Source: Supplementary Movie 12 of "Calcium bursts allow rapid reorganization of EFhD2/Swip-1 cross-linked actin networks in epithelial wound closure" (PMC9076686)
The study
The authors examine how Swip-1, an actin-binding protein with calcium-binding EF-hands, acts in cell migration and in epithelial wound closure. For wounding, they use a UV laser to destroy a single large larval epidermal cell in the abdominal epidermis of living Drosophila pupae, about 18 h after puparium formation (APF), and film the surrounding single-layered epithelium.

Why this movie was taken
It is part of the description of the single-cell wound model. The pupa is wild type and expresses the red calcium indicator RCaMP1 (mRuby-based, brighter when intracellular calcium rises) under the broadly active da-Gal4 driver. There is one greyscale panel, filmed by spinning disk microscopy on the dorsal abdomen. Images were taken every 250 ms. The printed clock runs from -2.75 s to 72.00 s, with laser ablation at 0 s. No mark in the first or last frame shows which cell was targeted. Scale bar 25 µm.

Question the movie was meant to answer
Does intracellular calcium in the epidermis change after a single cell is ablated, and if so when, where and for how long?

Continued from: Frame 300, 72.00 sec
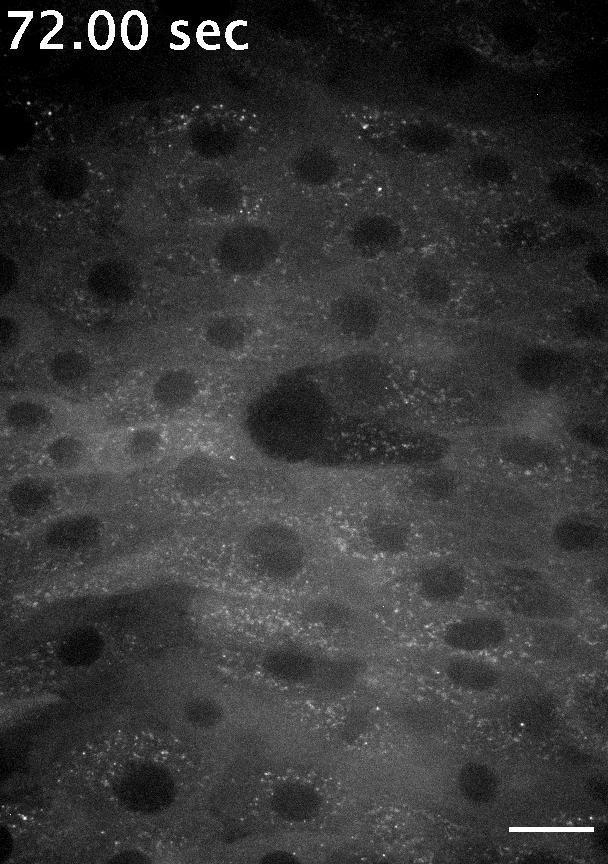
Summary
The pupal epidermis is a sheet of large larval cells that keep cytosolic calcium low by pumping, so a wound can release a steep gradient as a signal. The sheet was quiet before ablation (-2.75 to -0.25 s). At 0 s the laser tore one cell, and by 0.25 s RCaMP1 signal was high around the damage, too wide for simple diffusion and probably including neighbours. The first ring of neighbours largely filled by about 1.75 s. After a pause, more cells ignited one by one from about 6 s, fitting messenger passing through gap junctions and triggering ER release, or a slower extracellular cue as in the fly notum. Spread ended at about 21 s. Most responders then held calcium high until about 40–45 s; the dimming before that matches bleaching in silent cells. Real clearance followed, probably through SERCA and plasma-membrane pumps, generally from the periphery inward. Meanwhile the damaged cytoplasm lost its soluble indicator, and the opening changed shape: its rounded end moved inward by several micrometres while the upper border bulged outward.

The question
Yes: epidermal calcium rises after a single cell is ablated. The movie answers "when" and "where" clearly within the field: the -2.75 s frame shows the resting sheet, 0.25 s the immediate local rise, and 7.5 to 19.25 s the recruitment of several rows of intact neighbours, with some cells left out. The wave reaches the field edges, so its full extent is unknown. "How long" needs a bleaching reference, because silent cells lose about half their signal by 72 s. Measured against them, outer cells stay high for roughly 30–40 s and are half recovered at about 44–51 s; many cells bordering the wound follow at about 55–65 s; a few beside its rounded end are still raised at 72 s. The correction assumes similar bleaching in all cells. This is one wound, without an unwounded control.

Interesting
First, a band of cells never responds, while cells beyond it ignite at 16–21 s, the first of them starting at its end bordering the band. The silent cells may pass messenger on without releasing calcium, or an extracellular cue may skip them. The pattern is clear, its cause uncertain. A neighbouring dim cell did respond, at about 11.5–16 s, so dimness alone is no sign of silence. Innexin or IP3-receptor knockdown, with a second calcium-insensitive marker, would separate these.

Second, the damaged area has two lobes and a second nucleus-like body. The lobe holding that body rose with the first ring and then declined steadily to about its level before wounding, while the ablation site and the other lobe fell well below theirs. It is probably a damaged neighbour that kept most of its indicator and may have resealed; my confidence is moderate. Membrane markers and an impermeant dye would test it.

Third, the rounded end moved inward mainly between about 38 and 55 s, as calcium fell, but the cell above the wound moved away from it. This looks more like rounding of the opening under tension than closure, although local actomyosin contraction could contribute. In the companion actin movie of another such wound, bright rim actin becomes clear only at about 1.5–2 min, later than this film. Imaging myosin with calcium, with and without a calcium chelator, would help.

